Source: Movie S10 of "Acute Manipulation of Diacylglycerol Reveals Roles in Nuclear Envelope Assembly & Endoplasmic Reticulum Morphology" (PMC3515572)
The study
The authors acutely lower DAG, or its precursor PtdIns(4,5)P2, in cultured cells and in sea urchin eggs and embryos, and look at the nuclear envelope and endoplasmic reticulum (ER).

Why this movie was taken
It belongs to the tests on unfertilised Lytechinus pictus eggs. Eggs were incubated for about 30 min with small lipid vesicles containing 1,3-DAG (an isomer that is not a second messenger), washed, then microinjected with the 5-phosphatase synaptojanin 1 (Syn1, 17 µg/ml), which removes PtdIns(4,5)P2. Red is DiIC18, injected in an oil droplet, which labels the ER. Some eggs in the study also received YOYO-1 (green, nucleic acid); whether this one did is not stated. Single panel, confocal, every 2 min, stated as 13 to 53 min post-injection (the file has 20 frames); no printed clock or scale bar.

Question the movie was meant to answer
In an egg pre-treated with 1,3-DAG, what does the ER pattern do over time after Syn1 injection?

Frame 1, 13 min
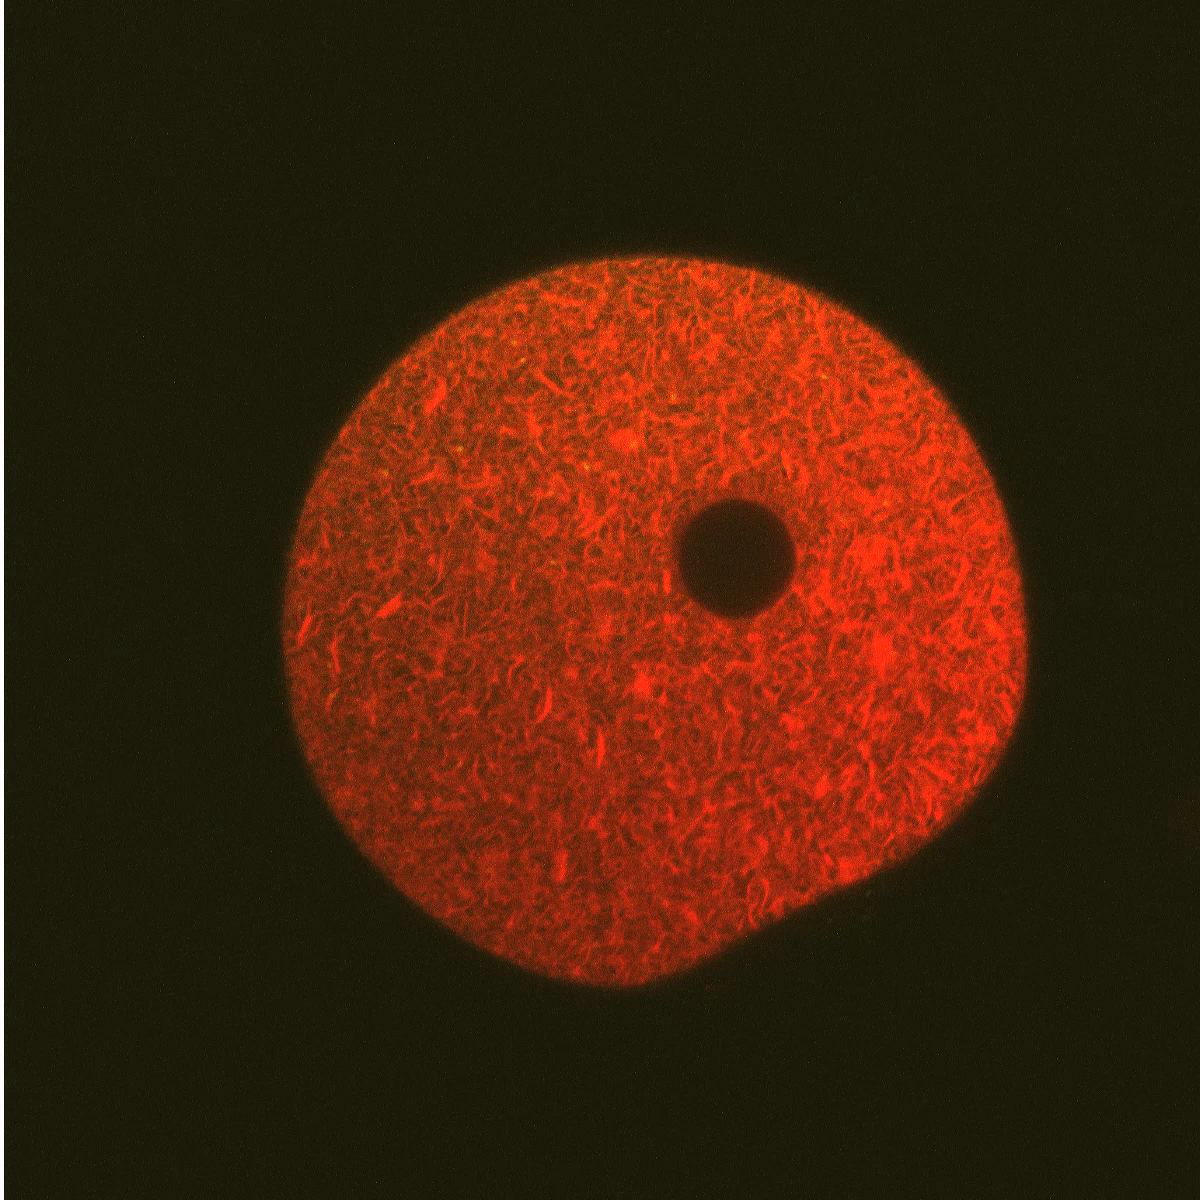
The unfertilised sea urchin egg carries a single continuous ER, mostly interconnected tubules. In other work on these eggs, this network stores calcium for release at fertilisation and is continuous with the envelope of the female pronucleus. DiIC18 moves within connected membrane, so its spread from an oil droplet reports ER continuity as well as shape.

Syn1 removes the 5-phosphate from PtdIns(4,5)P2, the substrate from which phospholipase C makes 1,2-DAG. That DAG acts as a second messenger, and its small, cone-shaped molecule also favours membrane curvature and fusion. In eggs of this kind depleted of DAG by another enzyme, DAG kinase, tubules convert to bright, growing sheets and stacks, and vesicles carrying 1,3-DAG prevent this (PMC6824487). The failure to look for here is therefore growth of dense sheet-like patches.

At 13 min the ER is still extended: DiIC18 marks short, curved, interwoven profiles from the cortex to the deep cytoplasm, with a few bright rods and patches that may be sheets or annulate lamellae seen on edge. The dye is still uneven, about 1.5 times brighter in the half of the egg that holds a smooth round dye-free body than in the opposite half, so it is probably still spreading. That body has no distinct labelled rim or nucleic acid signal and lies on the bright side, so it is probably the injected oil droplet, already depleted of dye, although the pronucleus is not excluded. With no pre-injection frame, subtle early Syn1 effects cannot be excluded.

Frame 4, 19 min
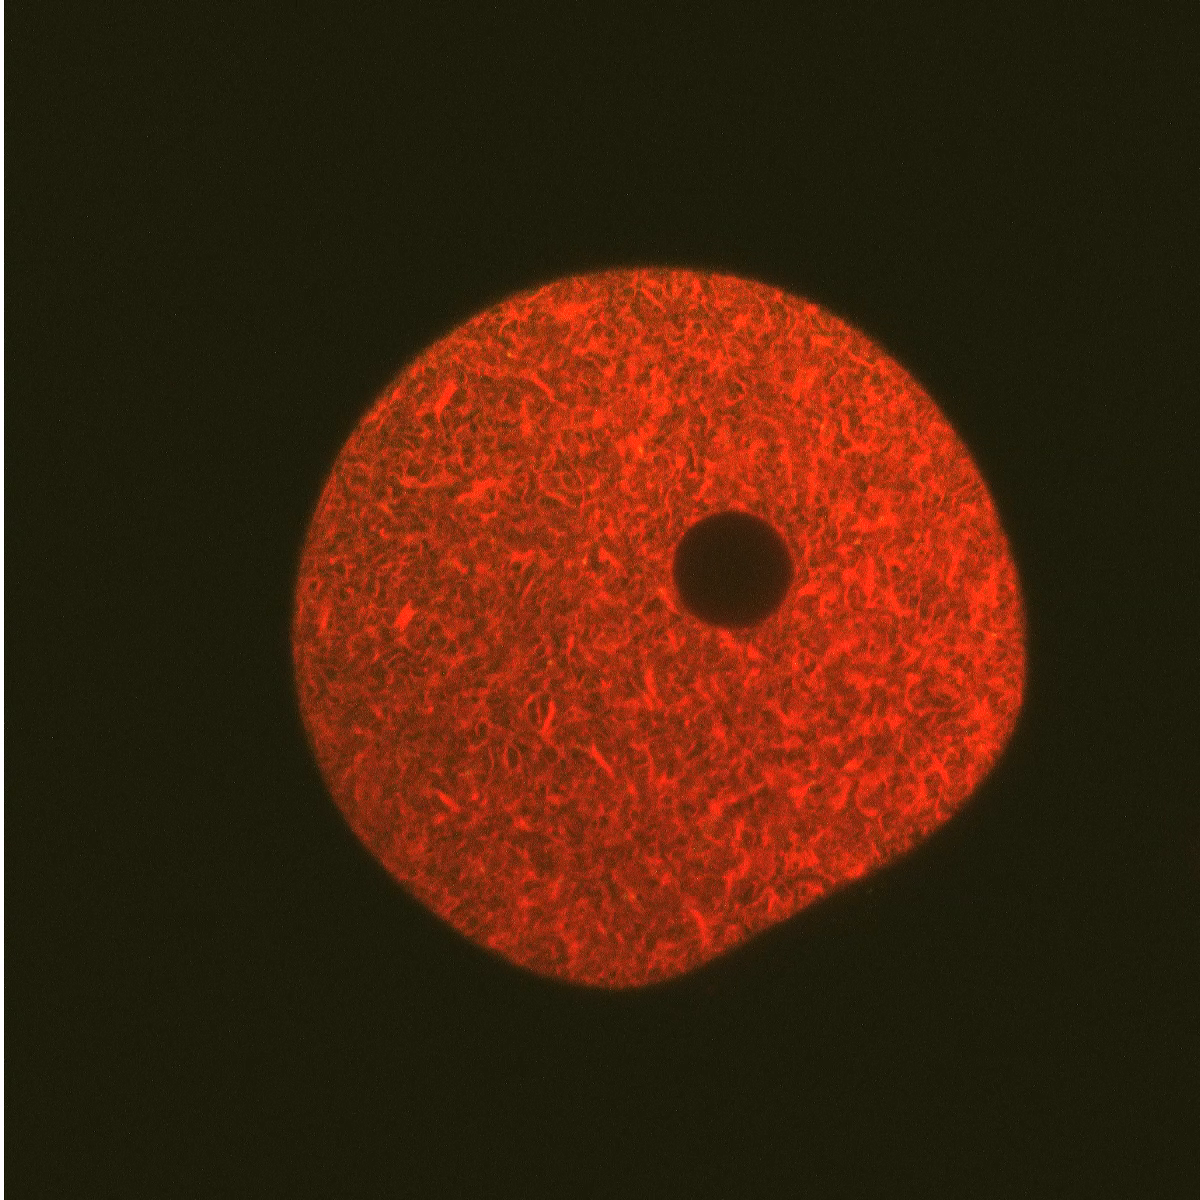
The egg keeps an extended, mostly tubular ER through 19 min, with no accumulation of large dense patches. DiIC18 still marks curved, interwoven profiles from the cortex to the edge of the dye-free body. Most fine profiles change from one frame to the next, so the membrane is probably moving and remodelling, although some may simply pass through the optical section. Several bright rods near the cortex hold their places instead, as stable sheets or annulate lamellae seen on edge would. The network thickens very slightly: membrane at least 25% brighter than its surroundings rises from 2.0 to 2.5% of the section. That could be early conversion of tubules to sheets, but a small focus shift would look similar.

In the companion egg given Syn1 without 1,3-DAG, the same measure is already near 5% at 17 min and rising quickly. If Syn1 is depleting PtdIns(4,5)P2 here too, ER architecture is withstanding it, which fits protection by 1,3-DAG but could also be a delay before the effect. The dye continues to even out, the dim half of the egg brightening by about 7% while the bright half holds, which suggests that DiIC18 is still moving through connected membrane. The dye-free body keeps nearly its size and still lacks a continuous labelled rim.

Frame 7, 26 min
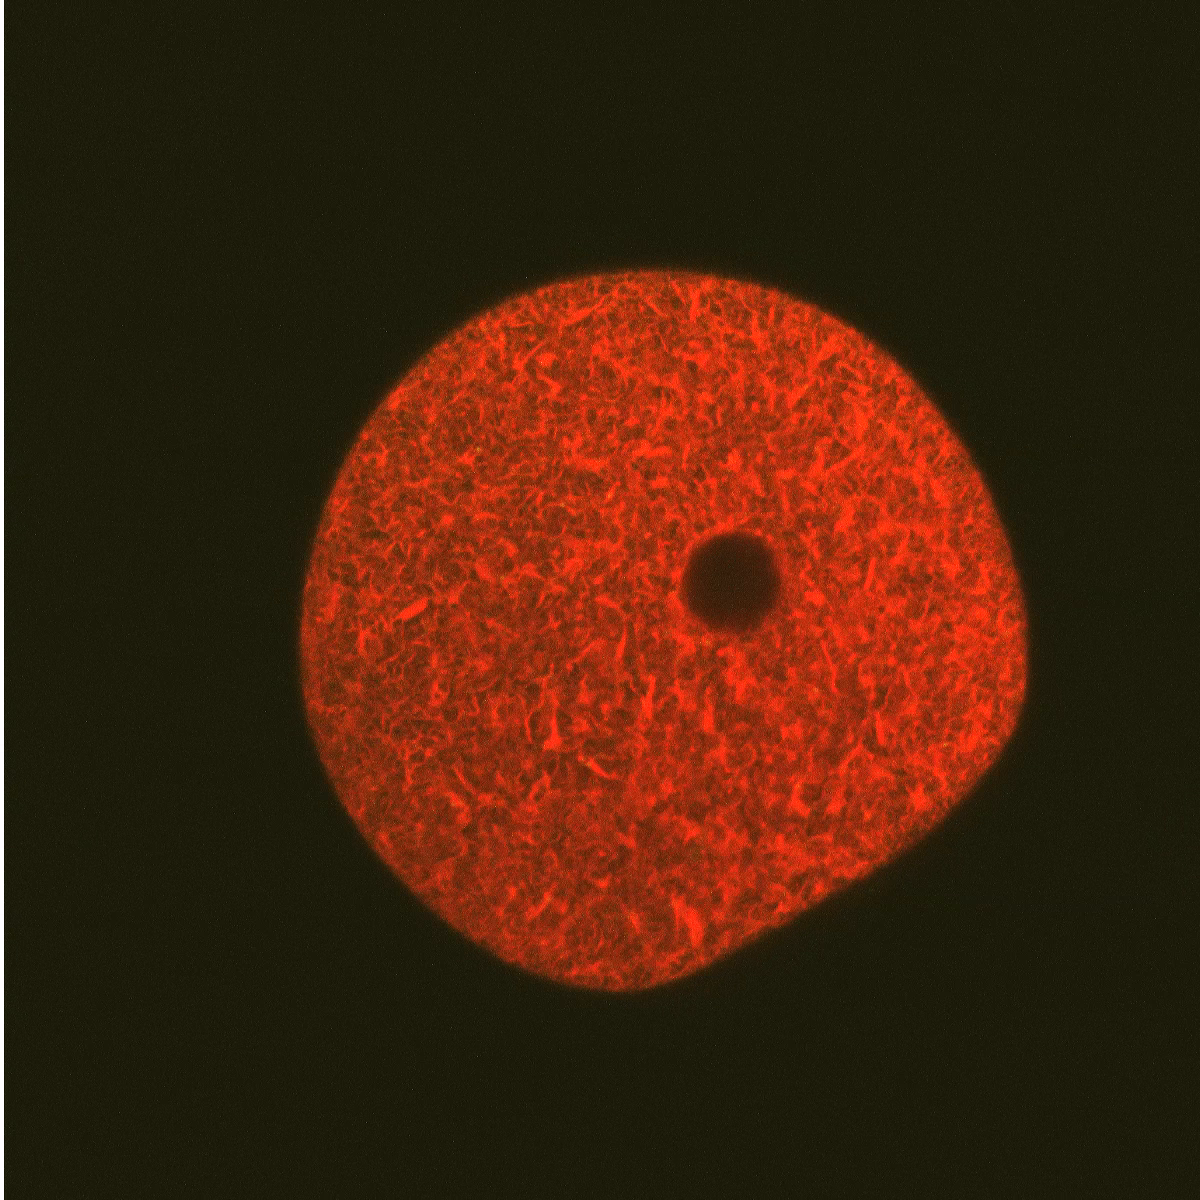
The egg's ER remains an extended network 26 min after Syn1 injection, without the large dense patches that form when 1,3-DAG is absent. DiIC18 still marks curved, interwoven profiles from cortex to deep cytoplasm, among thicker short strands and patches. One elongated bright patch toward the cortex persists throughout, suggesting a relatively stable sheet or membrane stack, while finer profiles rearrange around it. Coarsening progresses modestly, dense membrane rising from about 2.5 to 3.5% of the section, so some tubule-to-sheet conversion remains possible. In the companion egg given Syn1 alone it covers about 12 to 14% by this time. DiIC18 keeps evening out across the egg, as expected if the ER is still connected.

The dye-free body's profile narrows by about a sixth, starting at about 21 min, and its edge softens, while the egg's outline shrinks only slightly. The body leaving the section toward its cap explains this at least as well as true shrinkage. Because the elongated patch stays in view, movement of the body itself is somewhat more likely than a large focus shift. If this egg is of typical size, roughly 110 µm, the body was about 18 µm across at 19 min, probably large for a sea urchin pronucleus, and an oil droplet remains the better reading.

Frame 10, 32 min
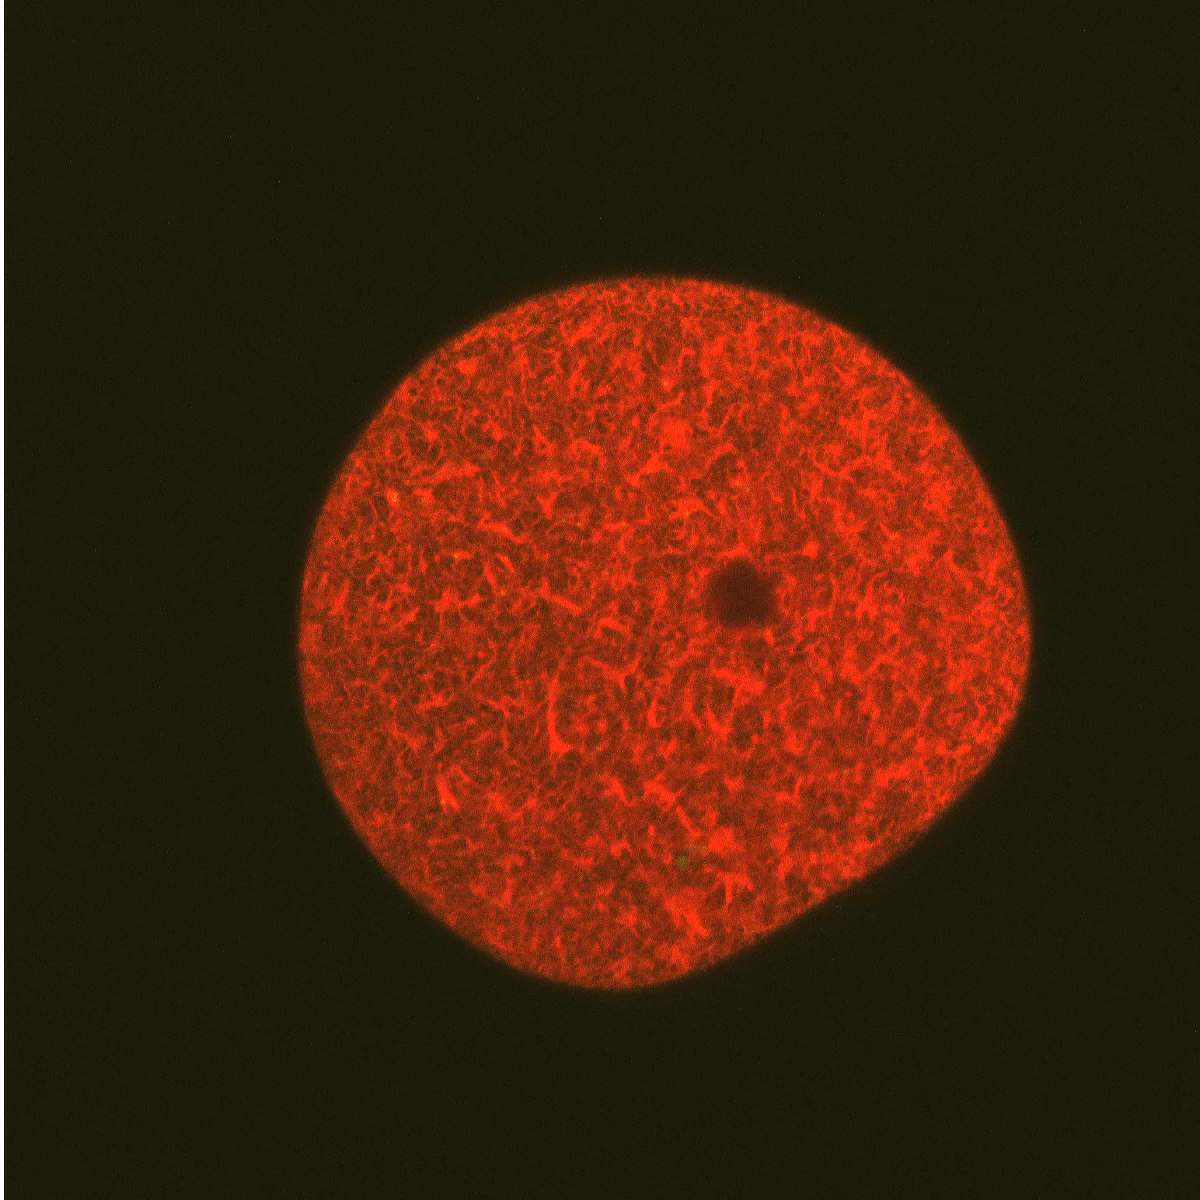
The egg still keeps its ER as an extended network at 32 min, which continues to fit protection by 1,3-DAG if Syn1 has depleted PtdIns(4,5)P2. DiIC18 marks curved, branching strands around unlabelled cytoplasm, probably yolk and other organelles. The strands are somewhat coarser and the gaps wider than at 26 min, dense membrane rising from about 3.5 to 4.4% of the section, perhaps through partial conversion of tubules to sheets, but a different optical depth could produce the same change. The companion egg given Syn1 alone has by now gathered about 16% of its section into broad patches. One strand deep in the cytoplasm persists throughout while many finer profiles change, so parts of the ER are stable for at least 6 min.

The dye-free body's profile narrows steadily by about a third, its interior gains haze and its edge blurs, while the egg's outline barely changes. Real shrinkage on this scale would mean losing roughly two-thirds of its volume. More likely, the body is leaving the section. The deep strand and a granule about 2 µm across remain in view meanwhile, so movement of the body in depth is more likely than focus drift alone. This is not evidence of nuclear shrinkage.

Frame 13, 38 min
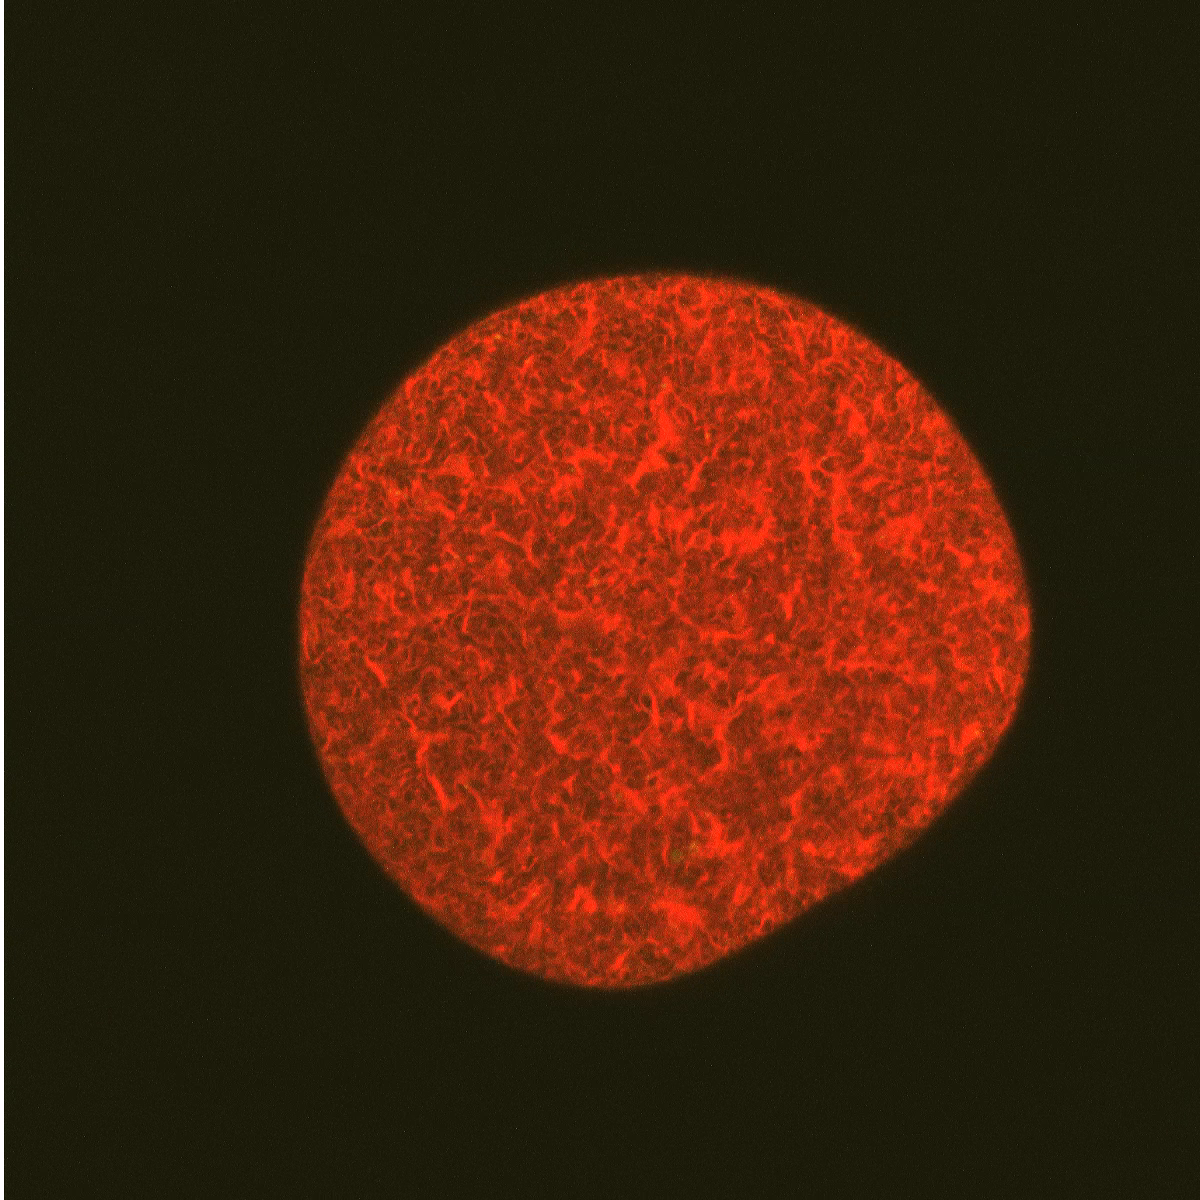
The egg still maintains a branched ER from cortex to deep cytoplasm at 38 min, although it is coarser than before. DiIC18 marks thick, forked strands, broad patches and curved profiles around unlabelled spaces, probably yolk and other organelles. A thick strand toward the cortex and a dense patch near the body's former site persist from 36 to 38 min while finer profiles change. Dense membrane now covers about 5.5% of the section, against 4.4% at 32 min and 2% at 13 min, which could mean more sheet-like ER, or partly a changed optical depth. The companion egg given Syn1 alone has about 19% in large, blocky patches by this time. The ER here is therefore not unchanged, but if Syn1 has removed its substrate, the result fits strong partial protection by 1,3-DAG.

The dye-free body fades to a hazy remnant at 34 min and is essentially gone by 36 min, its place taken by ER. It most likely left the optical section by moving in depth: a granule about 2 µm across elsewhere in the cytoplasm stays in view, which a large focus shift should have removed. If the body was the pronucleus, envelope breakdown cannot be strictly excluded, but no collapsing rim or released nucleic acid signal supports it.

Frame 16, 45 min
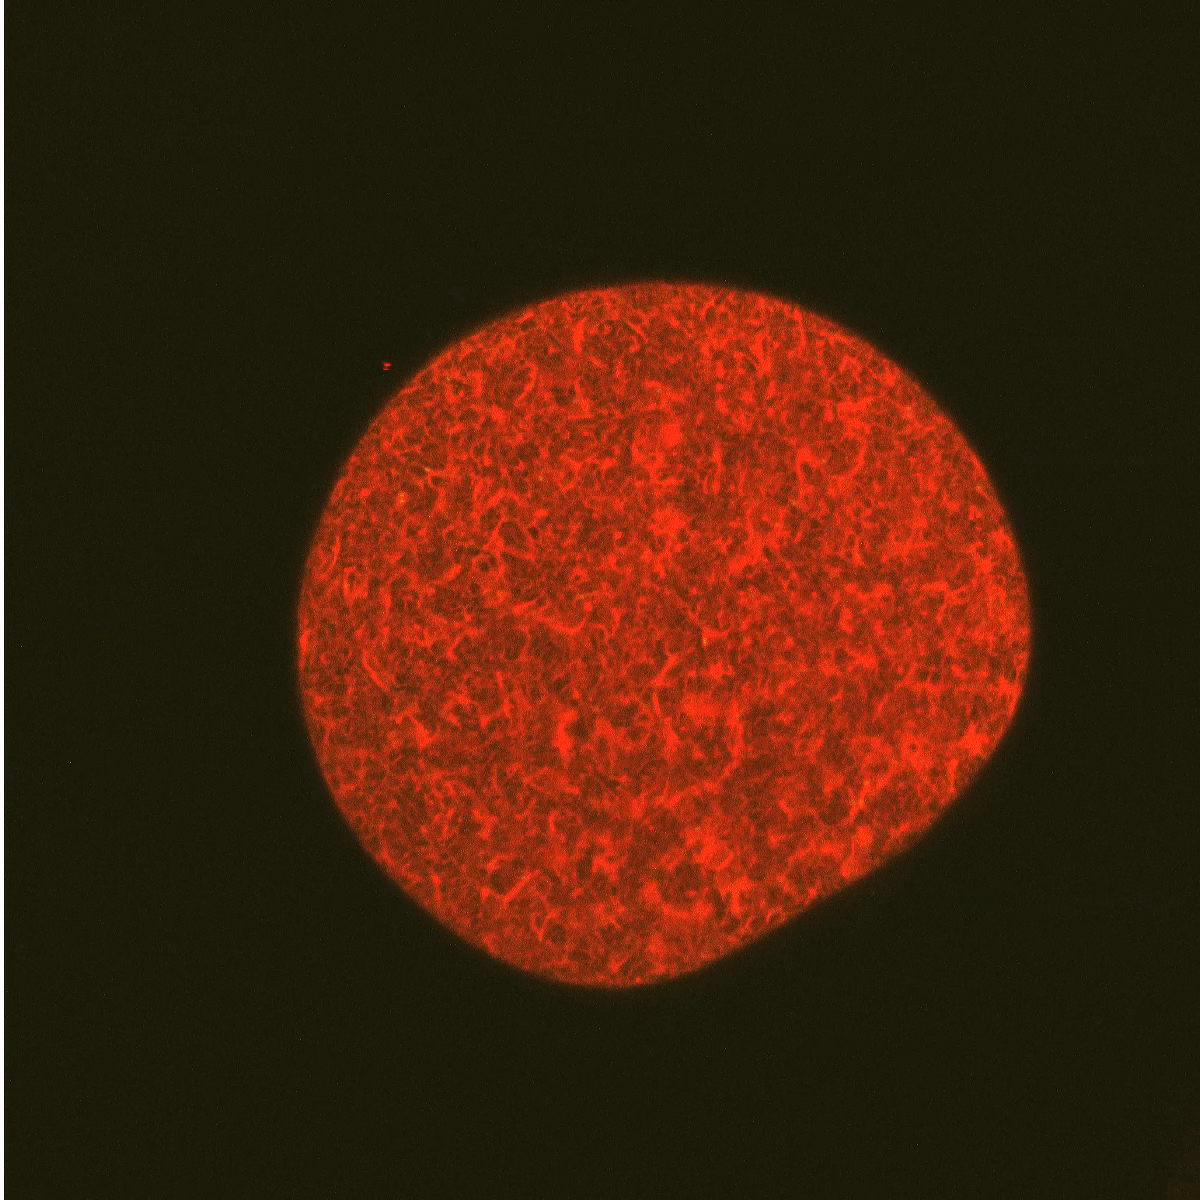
The egg still holds its ER as an extended network 45 min after Syn1 injection, and the coarsening has stopped. Dense membrane covers about 4.7% of the section, slightly less than the 5.5% at 38 min, while the companion egg given Syn1 alone has reached about 20% in large patches. If PtdIns(4,5)P2 has been depleted, that contrast makes protection by 1,3-DAG more plausible, although it compares single eggs.

DiIC18 still marks curved and forked profiles from the cortex inward, but most rearrange between frames. The thick forked strands of 38 min give way to finer, shorter profiles and scattered patches by 45 min. The earlier coarsening was therefore not an unlimited conversion to sheets, yet the network stays coarser than at 13 min. A dense patch between cortex and egg centre persists throughout and becomes more compact, probably a stable sheet or membrane stack.

Deep in the cytoplasm the pattern looks more mottled at 45 min. Local fragmentation is possible, but tubules cut crosswise would look the same. DiIC18 is now nearly even, the initially bright half only about 1.1 times the other, which argues that most of the ER stayed connected while the dye spread; photobleaching would test whether it still is. The dye-free body does not reappear.

